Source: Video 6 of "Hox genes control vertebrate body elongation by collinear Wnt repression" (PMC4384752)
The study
The authors electroporate DNA constructs into precursors of the paraxial mesoderm (the tissue that forms somites) in the epiblast of the anterior primitive streak of chicken embryos at about stage 5 HH, culture the embryos ex ovo, and test how posterior Hox genes, Wnt/βcatenin signalling and the transcription factor T/Brachyury bear on cell ingression and axis elongation.

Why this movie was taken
It compares four embryos side by side, from left to right: Hoxa13mutH (Hoxa13 mutated so it cannot bind DNA; control), Hoxa13, Hoxa13 plus T, and Hoxa13 plus βcatLEF (a constitutively active Lef1 that activates the Wnt/βcatenin pathway). Bright-field is shown in purple; green is H2B-Venus, marking nuclei of electroporated presomitic mesoderm progenitors and their descendants. Ventral view, anterior up, wide-field 10x, from stage 6 HH onwards. The methods give 6 min between acquired frames; the printed counter runs 00:00 to 01:19 over 80 frames, its unit is not stated and it may not be real time. No scale is stated.

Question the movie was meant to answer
How do axis lengthening and the distribution of labelled cells compare among the four conditions?

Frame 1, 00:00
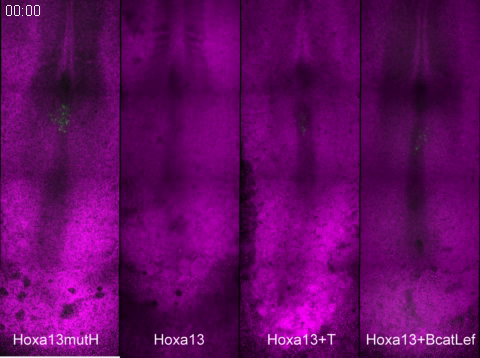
Each of these four chicken embryos is building its body from head to tail. Precursors in the epiblast of the anterior primitive streak undergo epithelial-to-mesenchymal transition, ingress, and become presomitic mesoderm, which later segments into somites. As the node and streak regress tailward, some precursors stay behind in the epiblast as a reserve. Elongation depends on the supply of ingressing cells and, from other work in chick, on graded random motility within the posterior presomitic mesoderm. Wnt/βcatenin signalling, partly through its target T, sustains mesoderm formation. Hoxa13 normally comes on late, so expressing it now tests whether a terminal Hox protein can slow ingression and elongation early, and whether adding T or active Lef1 overcomes that. The DNA-binding mutant is the control.

At the start, all four embryos still have much of the axis to make: a dense midline, probably node and thickened streak, lies behind the paired lines of the forming axis. The Hoxa13 embryo already shows a few transverse somite furrows, so stages may not match exactly. H2B-Venus nuclei cluster at and beside the streak just behind the node in the control, with fewer in the two co-expression embryos. None is discernible with Hoxa13 alone, probably because the reporter is still too faint.

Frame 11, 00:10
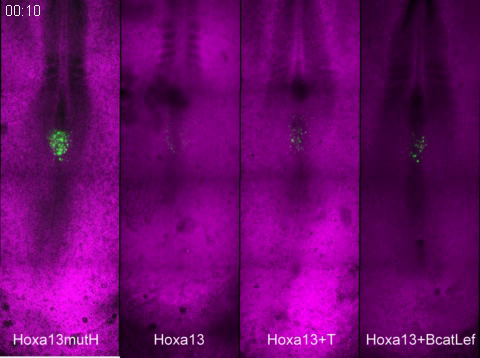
All four embryos are regressing the node and laying down axis in its wake, while the electroporated progenitors accumulate H2B-Venus. In the control the node and the labelled cluster behind it move tailward together, and somite furrows now cross the mesoderm anterior to the node. The cluster is brighter and more compact, with no labelled trail in the presomitic mesoderm, so most of these cells are probably still in the progenitor zone.

In the Hoxa13 embryo, faint nuclei gradually emerge in sparse strands along the midline, which supports the reporter having been too weak at first. Its somite rows lengthen, so segmentation continues, but a drifting dark mass hides the node region and prevents a fair reading of regression.

With T or active Lef1 added, labelled nuclei also become more visible but shift tailward less than in the control. Unequal stage, labelling or embryo drift could explain this; neither a Hoxa13 effect nor a rescue can be judged yet.

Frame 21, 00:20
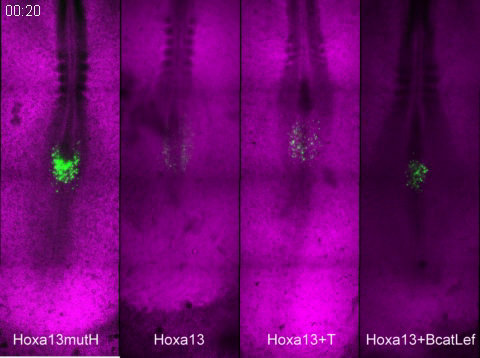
The control's progenitor pool now seems to be both supplying mesoderm and keeping a reserve. Its labelled cluster travels tailward just behind the node, with a dense midline core. From about midway it extends two short anterior horns beside the axis, probably newly ingressed cells entering the presomitic mesoderm. More somite pairs have formed anterior to it.

In the Hoxa13 embryo, H2B-Venus nuclei resolve into two faint strands flanking an almost unlabelled midline, and they advance less than the control's. Labelled cells may have left the midline without a lasting reserve, or few may have been targeted there. Wide-field imaging cannot separate epiblast from mesoderm. Segmentation clearly continues.

With T added, labelled cells spread to both sides while somite furrows appear. The whole embryo slips headward once, between 00:14 and 00:15, which hides their advance; measured from its own segmenting mesoderm, the labelled tail gains about as much distance as the control's. With active Lef1, the cluster stays compact at the midline and now also advances about as far as the control's, so its earlier lag has not persisted. This fits Wnt activity maintaining progenitors, but one embryo per condition cannot establish rescue.

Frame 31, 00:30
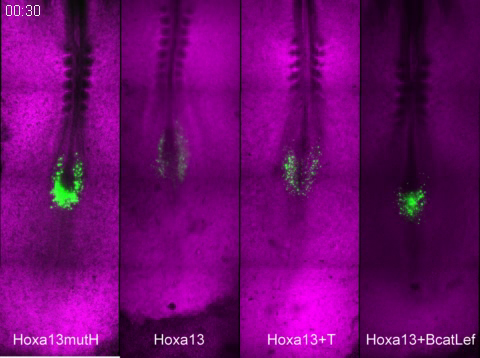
The control is now clearly doing both jobs: its progenitor zone regresses as a dense midline reserve while shedding cells into presomitic mesoderm. The labelled horns lengthen into two arms flanking the axis, still joined to the core, and another somite or two forms anteriorly.

With Hoxa13 alone, the drifting mass has cleared, so regression can be read more fairly. The labelled strands lie beside an almost unlabelled midline, and measured from the somites their tail end gains only about 60% of the control's distance, although segmentation continues. This fits early depletion of the labelled reserve and slower elongation, but sparse targeting remains possible, and so does delayed ingression, because cells still in the epiblast would look the same from below.

With T added, the labelled cells keep pace with the control's relative to the somites. They split into a V with only a thin midline junction, suggesting cells enter mesoderm without a large reserve. With active Lef1, the cluster advances slightly farther, brightening and broadening but staying at the midline, probably because high Wnt activity favours retention or delays exit.

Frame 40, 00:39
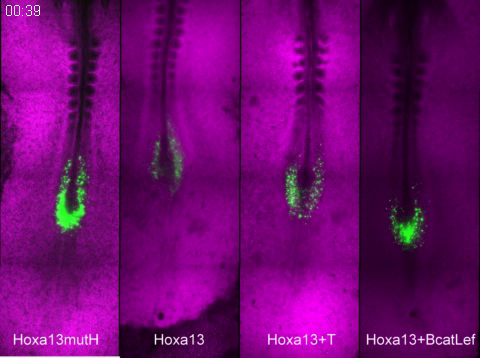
The active Lef1 embryo now releases mesoderm as well as holding a reserve. Its compact H2B-Venus cluster opens into two short arms beside the axis while a bright core stays at the midline. This resembles the control's earlier pattern, so Lef1 has at most delayed exit, unless this embryo was simply younger.

In the control, the arm tips stay nearly in place while the core moves tailward. The arms therefore lengthen mainly because the regressing progenitor zone leaves cells behind in the presomitic mesoderm, and another somite forms anteriorly.

With T added, labelled cells advance about as far as the control's and the V becomes a loose U. Scattered nuclei still bridge the midline, so a sparse reserve may remain.

With Hoxa13 alone, the labelled tail end advances only about half as far, but the somites also shift headward, so the axis gains roughly 70% of the control's length. Its two strands still flank a nearly unlabelled midline, which carries only a dim, blurred haze, consistent with a reduced progenitor supply. Rescue looks plausible, but unequal targeting and single embryos leave it unproven.

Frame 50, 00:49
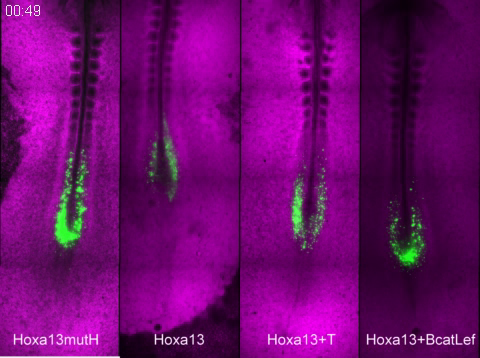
The progenitor zones are still feeding the axis, but at unequal rates. In the control, the dense midline core regresses while the somites and the arm tips shift headward, so the axis lengthens from both ends and the arms stretch along the presomitic mesoderm.

With active Lef1, the posterior edge moves slightly farther tailward than the control's, but measured from the somites both gain the same length. The arms elongate as the broad core shrinks to a crescent, suggesting that the reserve is now being spent on mesoderm while part remains at the midline.

With T added, the labelled tail moves about twice as far tailward as the control's, but its somites hardly shift headward; measured from the somites its gain is only about 15% larger. The U narrows and stretches with few nuclei at its midline tip, so elongation need not depend on a large labelled reserve; unlabelled neighbours may contribute.

With Hoxa13 alone, the axis gains about half the control's length. The strands lengthen modestly and one tapers tailward, but the midline stays nearly unlabelled. Axis growth is therefore slowed, not stopped, consistent with poor replenishment, although sparse targeting remains possible.

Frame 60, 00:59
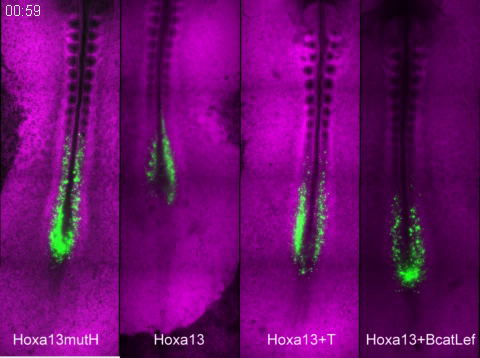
The axis is still elongating in all four embryos, and the control's headward half now moves more than its tail. The somites and arm tips shift headward together while the labelled core regresses more slowly, so the presomitic mesoderm between them stretches. Measured against the somites, the control lengthens about as much as the T and Lef1 embryos.

With T added, the labelled arms narrow toward the axis and lengthen, and only a few nuclei remain at the midline tip. Convergence and cell motility in the mesoderm probably contribute, with unlabelled neighbours filling the progenitor zone. With active Lef1, the arms lengthen and the midline reserve shrinks to a small bright knot, so it is being spent but not exhausted.

With Hoxa13 alone, the posterior edge barely advances and the axis gains only about a quarter of the control's length, its slowest stretch so far. The unlabelled tissue behind the strands creeps tailward just as slowly, so the slowdown belongs to the axis and is not only a matter of where cells were labelled. Apart from a dim, blurred haze near the tail, the midline holds no pool. This strengthens the reading of slowed supply.

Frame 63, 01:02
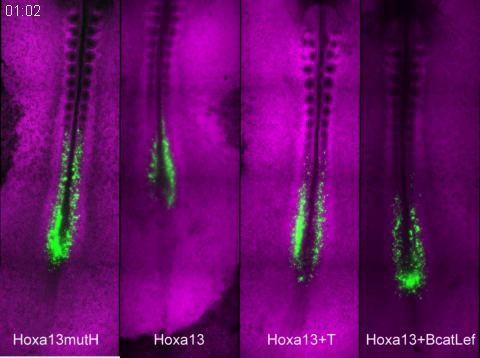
The control, T and active Lef1 axes keep elongating steadily, while the Hoxa13 embryo's tail end begins to move faster. If each counter step is 12 min, the interval printed on a companion movie that shows this same Hoxa13 embryo, about 36 min passed, still under half of the roughly 90-min chick somite cycle.

In the control, the somites and arm tips shift headward while the labelled core regresses, so the tissue between them keeps stretching. A somite boundary sharpens just ahead of the foremost H2B-Venus nuclei, so the oldest labelled descendants now lie near the segmentation front and will probably soon join somites.

The T and active Lef1 embryos also extend tailward. With T, the two arms still meet through only a few midline nuclei; with Lef1, the midline reserve moves back with the tail end and persists.

With Hoxa13 alone, the labelled tail end moves back about as far as the control's, several times faster per step than in the preceding interval, but its somites stay almost still, so the axis gains only about half as much. The midline gains no labelled pool, so an influx of labelled progenitors does not explain the quickening.

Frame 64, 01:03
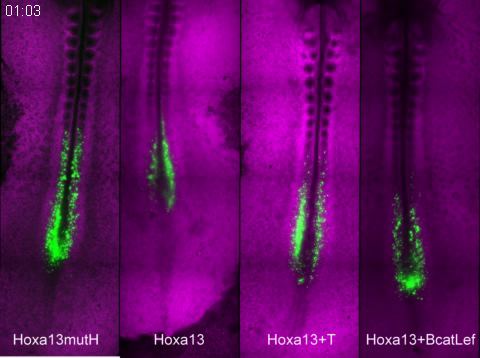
The axis changed little beyond a small continuation of elongation, as expected if one counter step is about 12 min, a small fraction of the roughly 90-min chick somite cycle. No embryo clearly adds a somite, and the foremost H2B-Venus nuclei in the control remain in the presomitic mesoderm just behind the last visible somite.

The labelled populations also keep their arrangement. The control and active Lef1 embryos still hold a dense midline reserve at the tail end, the T embryo's arms meet through only a few nuclei, and the Hoxa13 strands flank a midline without a dense labelled pool. Cells therefore do not redistribute suddenly between reserve and mesoderm. The posterior edges shift tailward by very little. The Hoxa13 embryo's whole rear half, including tissue beside the axis, slides tailward slightly more than in its recent steps while its somites stay put, so this is a tissue-wide stretch and not something only the labelled cells do. One step is too short to rank the four rates.

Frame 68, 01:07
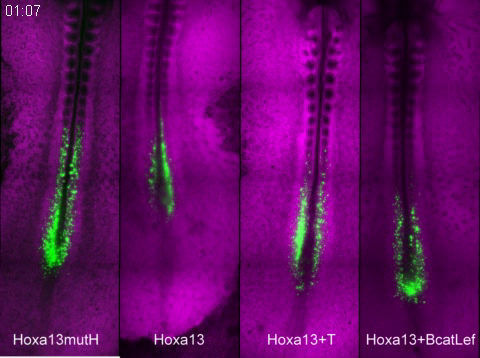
Small steps have added up to visible lengthening in all four embryos. In the control, the somites shift headward by about as much as the progenitor core regresses, so growth again stretches the presomitic mesoderm from both ends. The foremost labelled cells move headward with the axis and stay close behind the last somites.

With T or active Lef1, the somites also move headward while the labelled tail moves back. The T embryo keeps only scattered nuclei at the midline tip, and the Lef1 embryo keeps its bright crescent, so a similar gain in length occurs with very different labelled reserves.

With Hoxa13 alone, the labelled tail end regresses at least as far as the control's while its somites hardly shift, so its total gain is about 80% of the control's. The surge that began around 01:00 therefore continues. Unlabelled tissue behind and beside the strands slides tailward with them, which points to stretching of the whole rear of the embryo more than to renewed output from labelled progenitors; the midline shows only a dim, blurred haze of label. The Hoxa13 axis remains shorter because of its accumulated lag.

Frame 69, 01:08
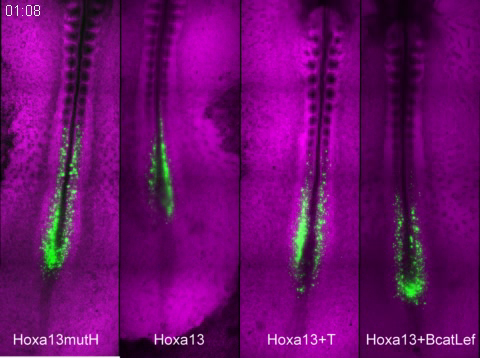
The system did not change visibly beyond a tiny continuation of elongation, as expected if this counter step is about 12 min. No embryo clearly adds a somite, and the tail ends move too little to rank their rates.

The labelled populations keep their arrangement. The control and active Lef1 embryos hold a dense midline reserve, the T embryo has only a few nuclei at its midline tip, and the Hoxa13 embryo still has two unequal strands with no dense midline pool. The brightening around the control is in the transmitted light, not in H2B-Venus, so it does not report new expression.

In the Hoxa13 embryo, the foremost labelled nuclei form a thin file hugging the midline. They may lie in medial presomitic mesoderm, which in chick derives from more anterior streak precursors. Their strand is blurrier than the sharp nuclei on the other side, however, so it may equally lie deeper, in the neural tube; in chick, epiblast of the anterior streak gives rise to both tissues (PMC8260230).

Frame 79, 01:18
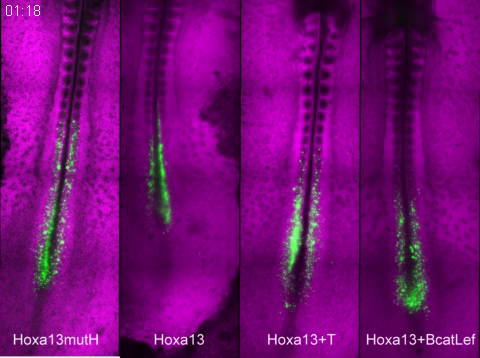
The control's progenitor zone keeps drawing down its reserve. As the tail end regresses, the compact H2B-Venus core thins and draws out along the axis, and the share of label in the rearmost tissue falls from about a quarter to a sixth, although labelled nuclei still reach its tip. Progenitors entering presomitic mesoderm, together with convergence and cell motility there, probably cause this; a focus shift could add to the loss of brightness, and a blurred band beside the midline may be deeper neural tissue. The foremost labelled nuclei now lie at the level of the newest somites, though wide-field cannot show whether they have joined them.

With T added, the tail regresses about as far as the control's with only a sparse labelled tip, and the foremost nuclei also approach the last somites. With active Lef1, regression is somewhat smaller and the midline crescent loosens but persists, so the reserve is still being spent.

With Hoxa13 alone, the tail regresses roughly half as far as the control's, and the midline gains no dense labelled pool. Its near-control pace around 01:07 was therefore not sustained, supporting slowed elongation, but sparse targeting and single embryos still limit any claim of rescue.

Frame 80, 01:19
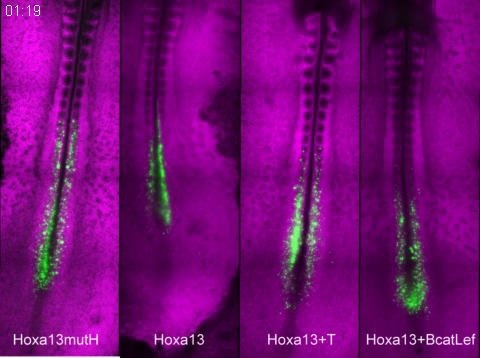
The axis does not visibly change beyond a very slight further regression of the control's tail end, as expected for one step of about 12 min. No embryo clearly adds a somite or redistributes its labelled cells.

The outcome is that the Hoxa13 embryo's H2B-Venus cells end closest to its somites, in two unequal strands without a dense midline pool, with about a quarter less axis between the last somite and the labelled tail than in the other three. This fits Hoxa13 limiting progenitor supply, with T or active Lef1 offsetting it. T leaves most cells in the mesoderm and few at the tip, whereas Lef1 keeps a broad midline reserve, so similar lengthening can accompany different reserves. Unequal targeting and single embryos still prevent proof.

In the control, a blurred band along the midline beside sharper mesodermal nuclei may be deeper epiblast or neural tube, since anterior-streak epiblast feeds both neural tube and paraxial mesoderm in chick (PMC8260230). Label at the midline is therefore not all mesoderm reserve.

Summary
The body axis lengthens as epiblast progenitors at the anterior streak ingress to form presomitic mesoderm, the regressing node and streak leave that mesoderm behind, and somites segment anteriorly. In the control, H2B-Venus cells begin as a cluster behind the node (00:00). By 00:30 they form a dense midline core with arms in the mesoderm. From about 00:40 the somites also shift headward, so the axis stretches from both ends, and the core steadily thins and draws out by 01:19. With Hoxa13 alone, cells split early into two strands beside an almost unlabelled midline (00:30), and lengthening slows to about a quarter of the control's by 00:49 to 00:59, then briefly quickens around 01:00 to 01:08 as the whole rear of the embryo slides tailward. With T added, cells form a V (00:30), then long arms with a sparse tip (00:59). With active Lef1, they stay in a midline cluster at 00:30, then release arms while keeping a posterior reserve to the end. Each counter step is almost certainly 12 min, because a companion movie with a printed 12-min interval shows this same Hoxa13 embryo in step; the movie then spans about 16 h. That fits the control's gain of about five somites by 00:30 (6 h), since the first chick somites form about every 75 min and later ones every 90 min (PMC11025740).

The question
The movie answers this partly. Measured from each embryo's own somites, from 00:10 to 01:18 the Hoxa13 axis gains somewhat under 60% of the control's length, while the T and Lef1 embryos gain about as much as the control. At 00:59 and 01:19 the Hoxa13 embryo's labelled tail lies about a fifth to a quarter closer to its last somites than in the other three. Comparing raw tailward distance misleads, because the somites shift headward by different amounts and the T embryo slips once as a whole (between 00:14 and 00:15). Distribution also differs: a core with arms in the control, two unequal strands with Hoxa13, arms with a sparse tip with T, and arms with a posterior reserve with Lef1 (00:30, 00:59, 01:19). This fits Hoxa13 slowing elongation by limiting progenitor supply, with T or Wnt activity offsetting it. It does not prove rescue: there is one embryo per condition, stage and targeting are unequal, and wide-field imaging cannot show whether cells have ingressed or remain in the epiblast. In companion movies, Hoxc11 and Hoxd10 embryos also have labelled tails that lag and come closer to the control's with active Lef1, but they keep label at the midline tip, so the empty-looking Hoxa13 midline may reflect its targeting.

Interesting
1. T and Lef1 embryos lengthen similarly with very different labelled reserves (00:59, 01:19): at the end about 7% of the label lies in the rearmost tissue with T and about 35% with Lef1. T may act mainly on mesoderm production and Lef1 on progenitor retention, or unlabelled neighbours may compensate. I am fairly sure of the pattern but not the cause. Counting epiblast and ingressed cells in sections, with equal targeting, would test it.

2. The Hoxa13 embryo's somites are spaced about 10% closer than the control's (00:59 to 01:19), most clearly among the newest ones. Segmentation may continue while the mesoderm supply shrinks. Confidence is low, because stage and focus differ and this is one embryo. Somite lengths at matched somite number, together with clock-reporter imaging, would test it.

3. One side carries more label in every embryo, by roughly 1.5 to 2.5 times including the control (00:59, 01:19), yet no axis bends strongly. In the control, Hoxa13 and T embryos the heavier side is also the blurrier one, so part of it may be deeper neural tissue and not extra mesoderm. Unlabelled cells or mechanical coupling across the midline may also balance the sides, and unequal electroporation could explain the label itself. I am confident of the asymmetry but speculative about the rest. Sections, or deliberate one-sided electroporation with the length and motility of each side measured, would test it.

